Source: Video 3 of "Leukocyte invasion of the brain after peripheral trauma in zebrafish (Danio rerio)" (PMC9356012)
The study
The authors amputate the tail tip of zebrafish larvae at 3 days post-fertilization as a model of injury far from the brain. They then use live imaging, gene disruption and behavioural tests to ask how the immune system and the brain respond.

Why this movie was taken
It is one of a set comparing four groups: control, tail-injured, il1b mutant, and il1b mutant with tail injury. This one is listed as the il1b mutant without injury. il1b encodes interleukin-1b, a proinflammatory cytokine; the mutation causes loss of function. The head of a living, anaesthetised, agarose-mounted larva is filmed by time-lapse light-sheet microscopy at 4 days post-fertilization. The line is kdrl:GFP (endothelial cells of blood vessels) with coro1a:DsRed (leukocytes: macrophages, neutrophils and lymphocytes). From their shapes, the white network should be vessels and the magenta cells leukocytes; the movie's colours are not explained in the text. Single panel. Red arrows were added by the authors to point out leukocytes. Frame interval, duration and scale are not given.

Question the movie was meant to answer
In an uninjured larva lacking il1b function, what do leukocytes in and around the brain do over time, and where are they relative to the blood vessels?

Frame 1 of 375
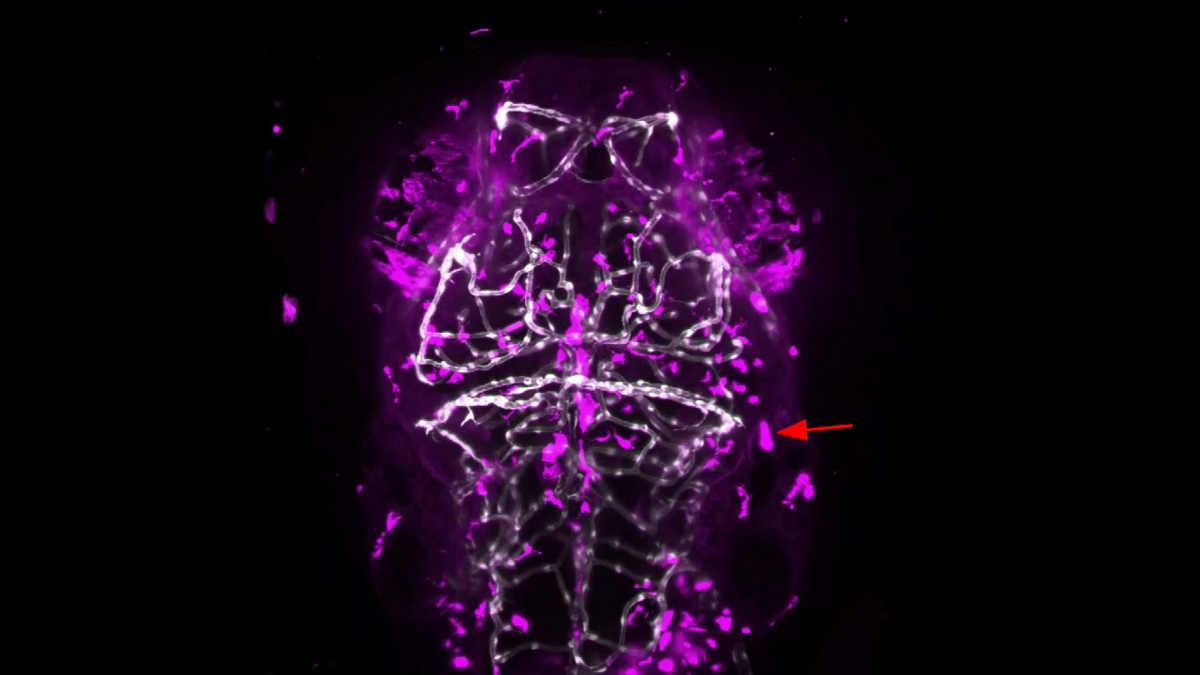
The brain of this larva is supplied by a closed endothelial network and patrolled by innate immune cells. The kdrl:GFP vessels form loops over the forebrain and optic tectum, a thick transverse vein near the midbrain-hindbrain boundary, and finer branches through the hindbrain. The coro1a reporter marks leukocytes as a class, so only shape hints at type. Branched cells lying among the tectal vessels are probably microglia or other macrophages, while compact or elongated cells outside the brain could be neutrophils or motile macrophages. In zebrafish, macrophages seed the brain as microglia from about 2.5 days, and interleukin-1b normally amplifies leukocyte recruitment after injury. This fish lacks functional il1b and has no wound, so it tests how leukocytes behave at baseline without that signal.

The loss of il1b has not emptied the head of leukocytes or grossly disrupted its vessels: the network looks continuous, and leukocytes occupy the tectum, the dorsal midline and the tissue around the brain, with many clustered behind the head. The arrowed cell is smooth and elongated, perhaps polarised for crawling, and lies lateral to the end of the transverse vein, apparently outside the brain. Patchy signal over the eyes may partly be pigment-cell reflection. One frame cannot show motility, and overlap with a vessel in an apparent projection does not prove contact.

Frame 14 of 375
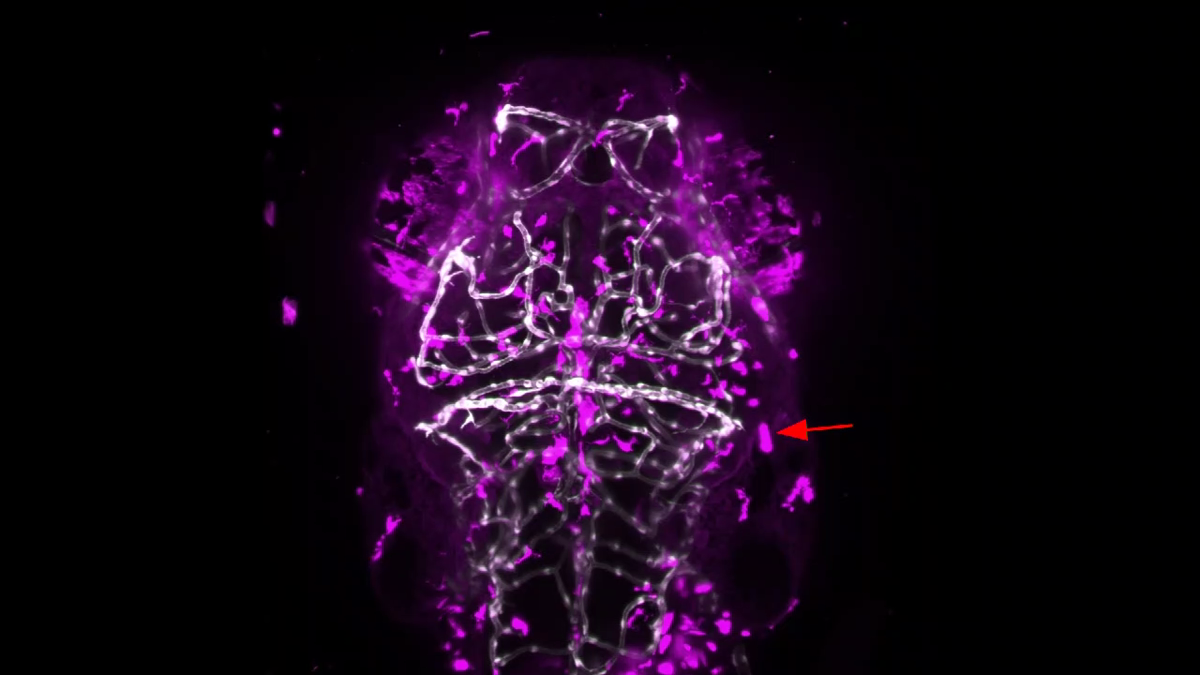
Most leukocytes hold their places over this interval, but one inside the tectum is on the move. On the side away from the arrow, a rod-shaped leukocyte fills a slender tectal vessel wall to wall and slides a short way along it, outward from the midline. A cell moulded to the vessel's width is probably in the lumen, squeezed by a capillary narrower than itself, although a cell wrapped closely around the outside would look similar.

The branched cells among the tectal vessels, the dense group along the dorsal midline and the cells lateral to the brain keep the same neighbours and nearly the same outlines. The arrowed cell is still elongated just beyond the lateral end of the transverse vein, so its polarised look has not yet become crawling; it shifts only with the vessels, which is movement of the head rather than migration. This mostly settled arrangement fits young microglia elsewhere, which often survey with their processes while the cell body stays put. The vascular loops keep their layout, with no obvious sprouting or loss. Because the frame interval is unknown, the stillness may only reflect a short time, and it cannot be credited to loss of il1b without the uninjured control.

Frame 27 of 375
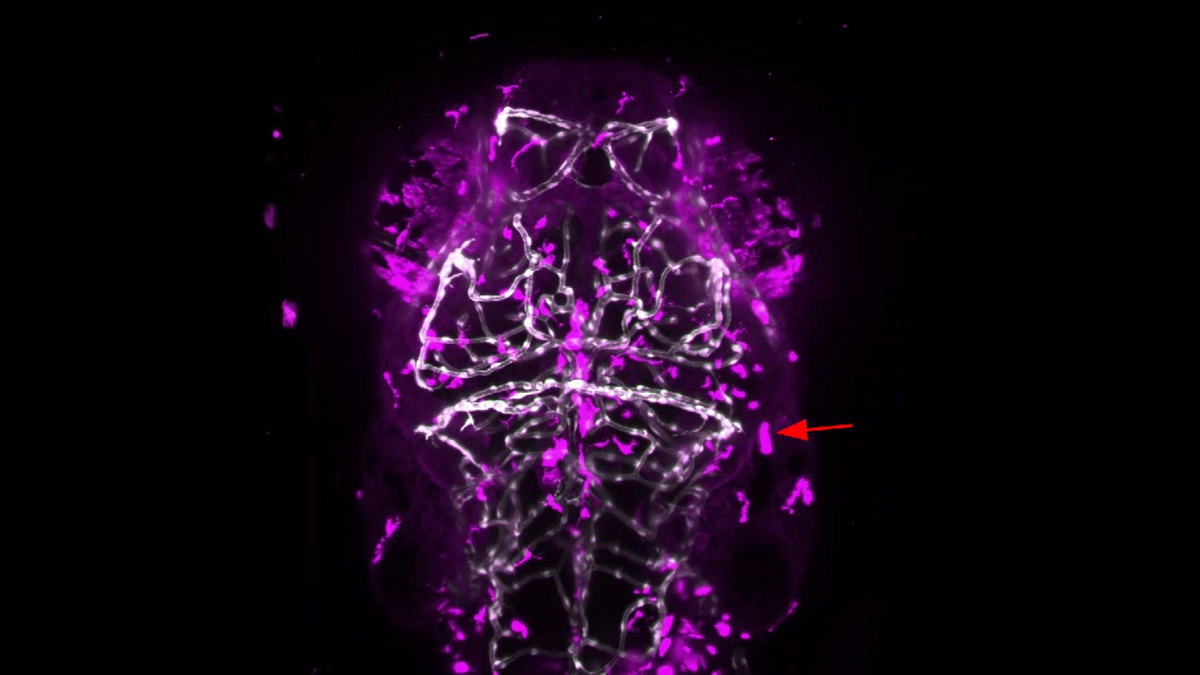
The rod-shaped leukocyte that filled a slender tectal vessel is gone, and the vessel stands clear. It had been sliding along that vessel, and no leukocyte of its size remains beside the vessel, so it was most probably a blood-borne cell that lodged briefly and was then carried on, rather than one that entered the tissue. Leukocyte traffic through brain capillaries therefore continues without il1b.

Elsewhere the arrangement stays settled, with no sign of cells converging on the brain. Those among the tectal vessels and along the dorsal midline keep their positions. The arrowed cell extends its forward end very slightly while its base stays beside the end of the transverse vein, too little to call migration. Slight differences in the outlines of a few tectal cells are too small to tell process movement from changes in focus. The endothelial network is unchanged, and no leukocyte can be seen crossing a vessel wall.

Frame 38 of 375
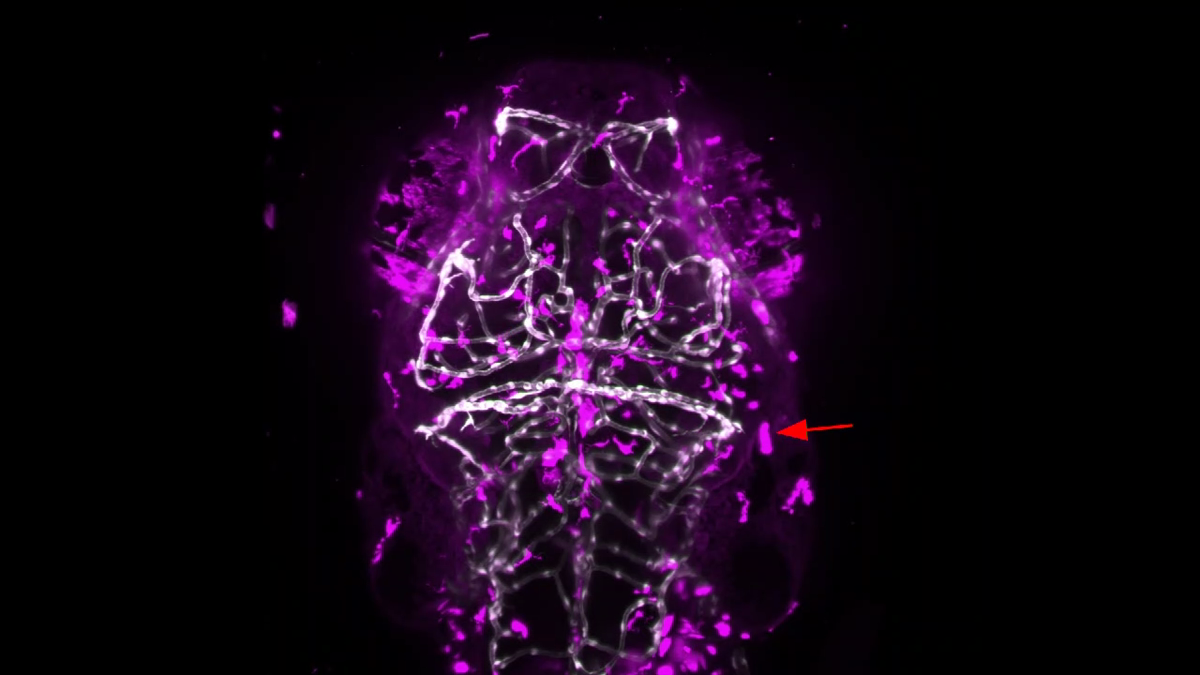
The leukocytes and vessels show no detectable change over this interval, because the same recorded time point is still on screen. The movie has so far advanced in steps, each time point staying up for about a dozen frames, and no step falls between these two views. The arrowed cell keeps the same outline beside the end of the transverse vein, and the leukocytes among the tectal vessels and along the midline keep even their finest visible contours.

The interval therefore carries no information about motility. What stands is the distribution, with leukocytes present in and around the brain without functional il1b, together with the earlier loss of one leukocyte from a tectal vessel, which only real elapsed time between the displayed steps could show.

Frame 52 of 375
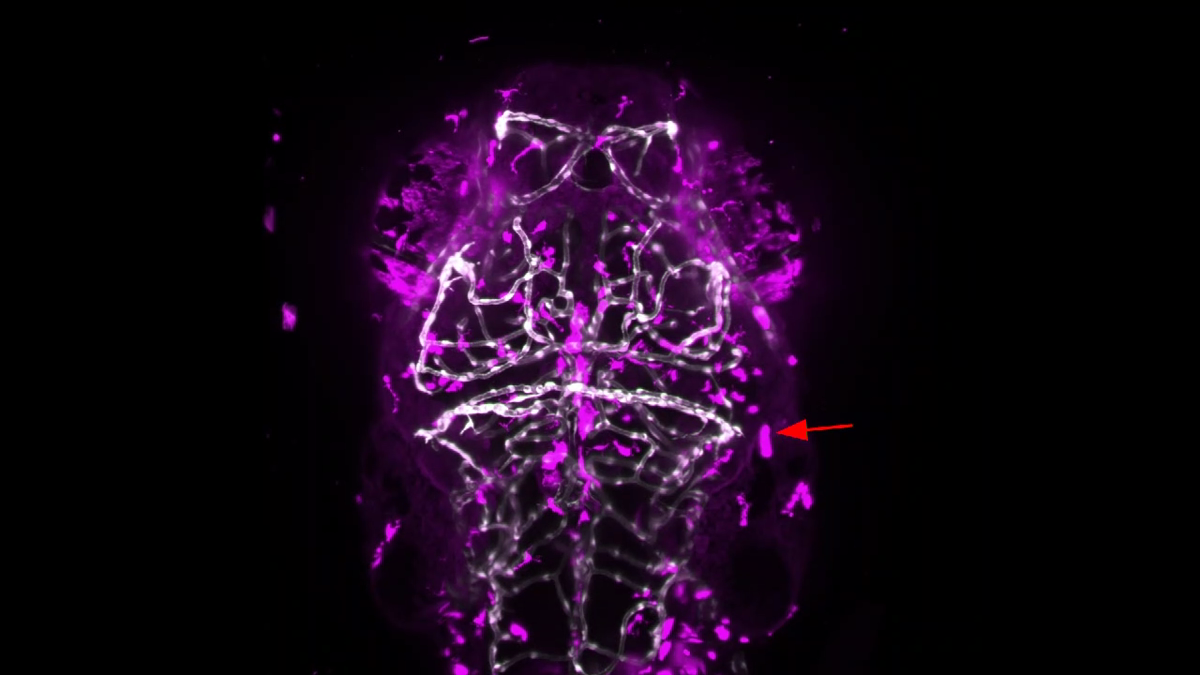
A leukocyte signal now runs through the lateral tectal loop on the arrowed side, the clearest sign yet of cells travelling in brain vessels. It appears at the second of two updates in this interval and fills the rear edge of the loop over a stretch several cell lengths long, where the vessel was previously almost clear. A single fast cell smeared during acquisition, or a short train of cells, in flowing blood would look like this; a perivascular cell spreading that far in one step is less likely, though the overlap cannot exclude it. A leukocyte signal along a vessel near the midline lengthens in the same step, perhaps for the same reason or by extending a process.

The arrowed cell stretches: its forward end pushes ahead and bends slightly while its base stays fixed beside the end of the transverse vein, making it about a sixth longer than at the start, before it eases back a little. This is probably actin-driven extension of an anchored cell rather than crawling. Most other leukocytes keep their places. Without il1b, leukocytes can therefore still circulate through the tectum and change shape, but single steps give neither speed nor direction of flow.

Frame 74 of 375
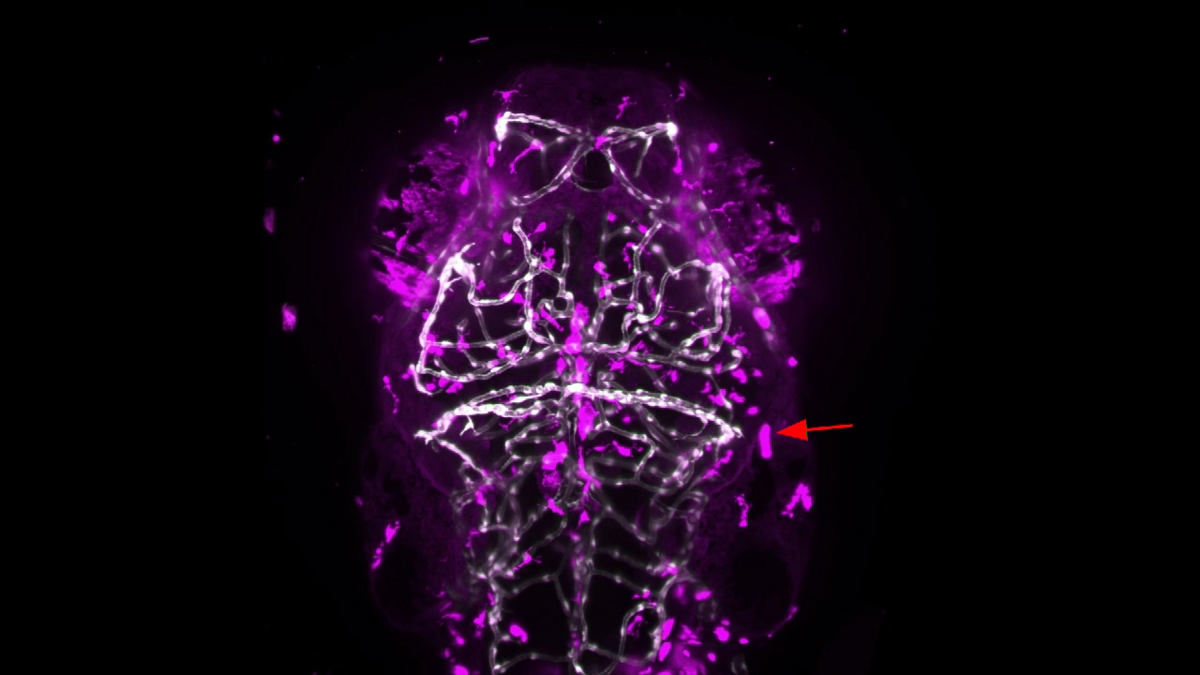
The leukocyte signal on the rear edge of the lateral tectal loop proves transient: it persists at first, then largely disappears in one step, re-exposing the kdrl:GFP vessel. This favours a leukocyte carried or rolling along the lumen over a perivascular cell settling on the wall, although a cell crawling outside could also have left between time points. No exit into the brain tissue can be traced. The leukocyte signal beside the near-midline vessel also shortens in the same step, so its earlier lengthening was probably a reversible extension or a passing cell rather than lasting growth.

Most tectal and midline leukocytes hold their places, with slight changes in outline that could reflect surveying processes. The arrowed cell stays elongated beside the end of the transverse vein without advancing. Without il1b, then, at least some leukocyte signal near vessels still turns over between time points against a mostly stationary population, with no sign of cells gathering in the brain.

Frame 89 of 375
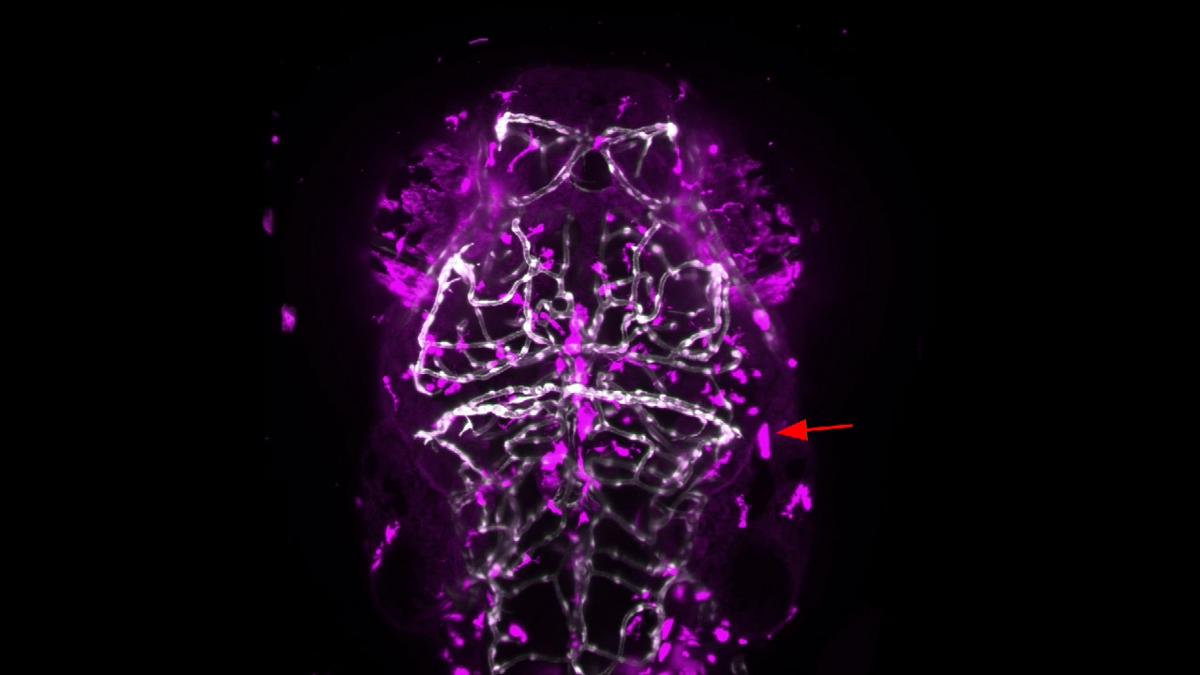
Blood-borne leukocytes again seem to be passing through the brain: three soft-edged leukocyte signals appear together on the side of the hindbrain away from the arrow, two overlapping vessels and one just outside the lateral vessel, where none was visible before. Cells caught in flow or lodged briefly would look like this, though the projection cannot place them inside the lumen.

The branched forebrain cell pushes a thin process forward from its body at the vessel, while its longer rear process stays in place, as a macrophage or young microglial cell does when probing its surroundings. The arrowed cell goes from a blunt rod to a form more tapered at its forward end, with its base still beside the end of the transverse vein, so it has not crawled. The tapering probably reflects cortical actin remodelling, although a slight rotation of the cell could look similar. The midline group and the deeper tectal leukocytes keep their arrangement, and the endothelial network is unchanged. Without il1b, cells change shape and circulate, but there is no visible gathering in the brain or crossing of a vessel wall.

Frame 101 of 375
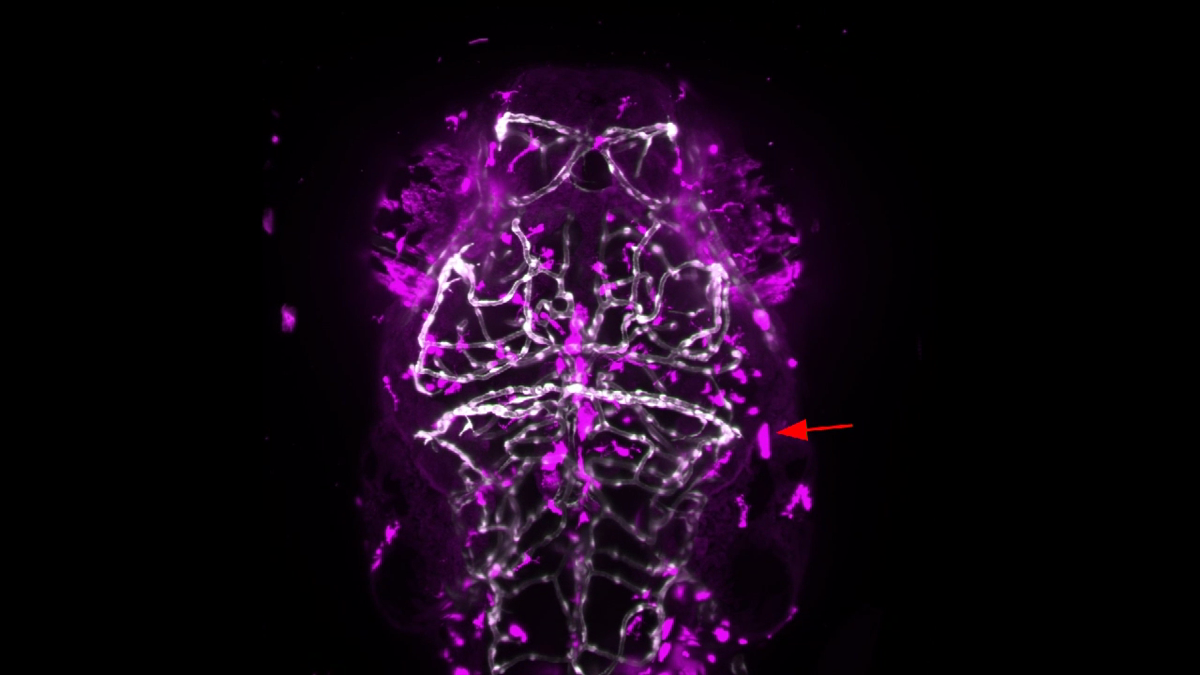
The leukocytes and the endothelial network show no detectable change over this interval. The arrowed cell keeps its tapered outline beside the lateral end of the transverse vein, and the irregular leukocyte at the front of the tectum, the midline group and the cells among the tectal vessels all retain the same contours. Because even the fine vessel signal is unchanged, this is probably another held time point, not a pause in cell activity.

The arrowed cell's taper therefore still rests on a single biological time point and cannot yet be called a stable polarity or the start of crawling. The interval adds no evidence for or against motility without il1b; the limited shape changes and transient vessel-associated signal seen earlier remain the only signs of leukocyte dynamics.

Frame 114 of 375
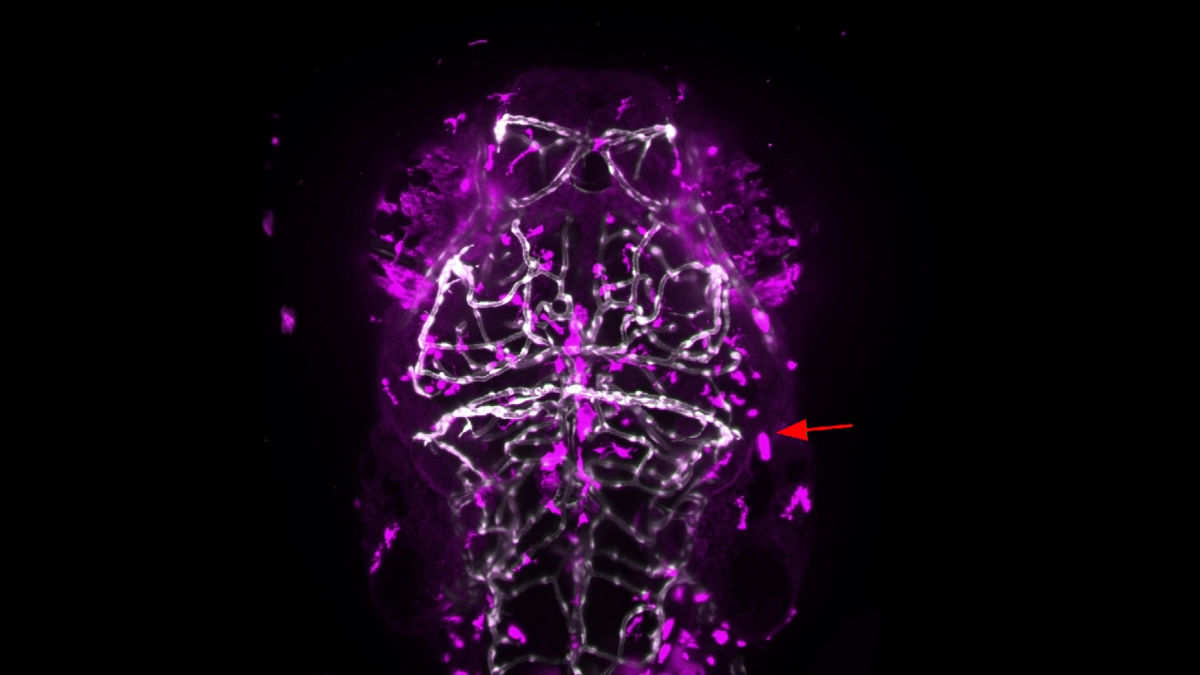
The arrowed leukocyte has shortened by about a fifth: its tapered forward end draws back while its base stays beside the lateral end of the transverse vein. The taper was therefore a reversible extension or a brief tilt of the cell, and it did not develop into crawling. Retraction probably reflects actomyosin contraction at the cell edge, although rotation out of the imaging plane could look the same. The compact leukocyte just ahead of it, nearer the brain, has been there since the start and does not move.

The forebrain cell's thin forward process gains a rounded tip, so its probing continues. Just behind the main transverse tectal vessel, a star-shaped leukocyte near the midline puts out a short process that ends in a small ring. This could be a phagocytic cup closing around debris, or simply a looped process. The three signals over the opposite hindbrain are gone, as expected of cells passing in blood. Along the eye away from the arrow, a rounded leukocyte has crept forward by about its own length since the start, in steps too small to notice singly. Without il1b, probing and slow crawling go on with no gathering in the brain.

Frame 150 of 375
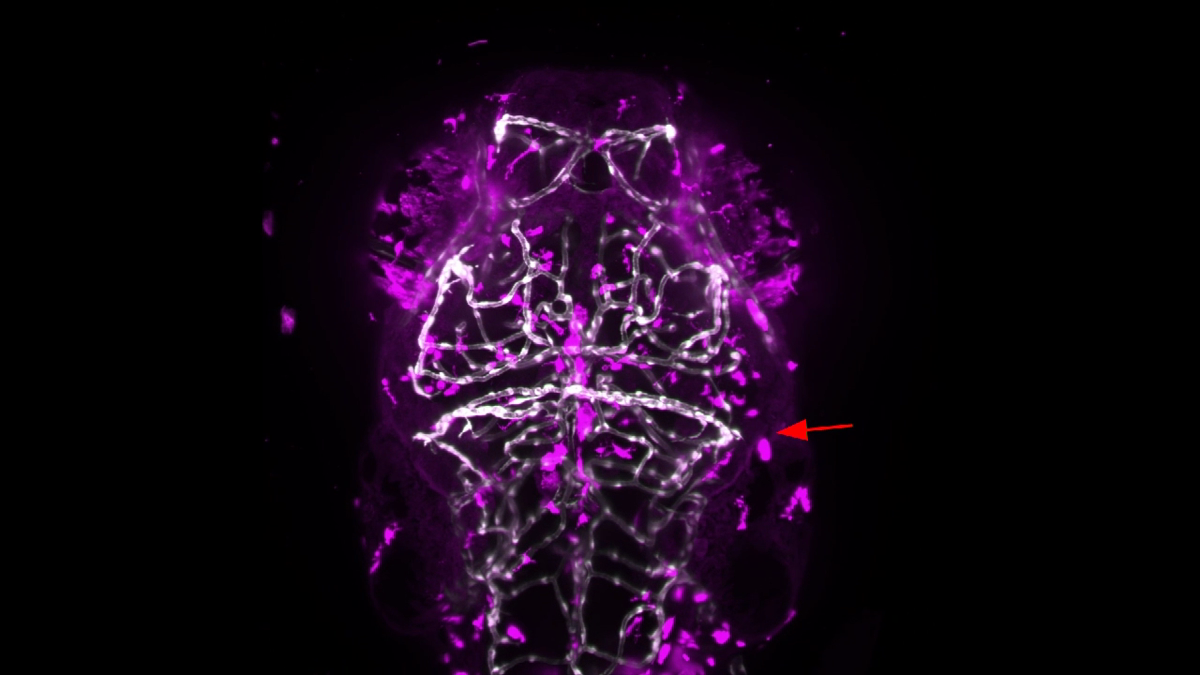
The arrowed leukocyte keeps contracting along its long axis, going from a short rod to a stubby oval beside the lateral end of the transverse vein. Its forward end draws in again while its base barely moves, so it is rounding up in place, probably through cortical actomyosin tension with no new leading edge, although tilting out of plane could also shorten it. The compact leukocyte ahead of it keeps its place.

Elsewhere, a leukocyte overlapping the lateral vessel behind the eye on the arrowed side lengthens forward along that vessel. It could be stretching within the lumen or crawling on the outer wall; the overlap cannot separate these. Near that eye, a rounded leukocyte also becomes elongated. Behind the main transverse tectal vessel, the star-shaped leukocyte holds its ring-tipped process, so the ring is more than a momentary ruffle, as expected if the cell is handling something it has enclosed, though no cargo is labelled. The forebrain cell's rear process begins to lengthen. The midline and tectal groups and the endothelial network otherwise hold. Without il1b, individual cells remodel in different directions, which argues against a shared directional cue over this interval.

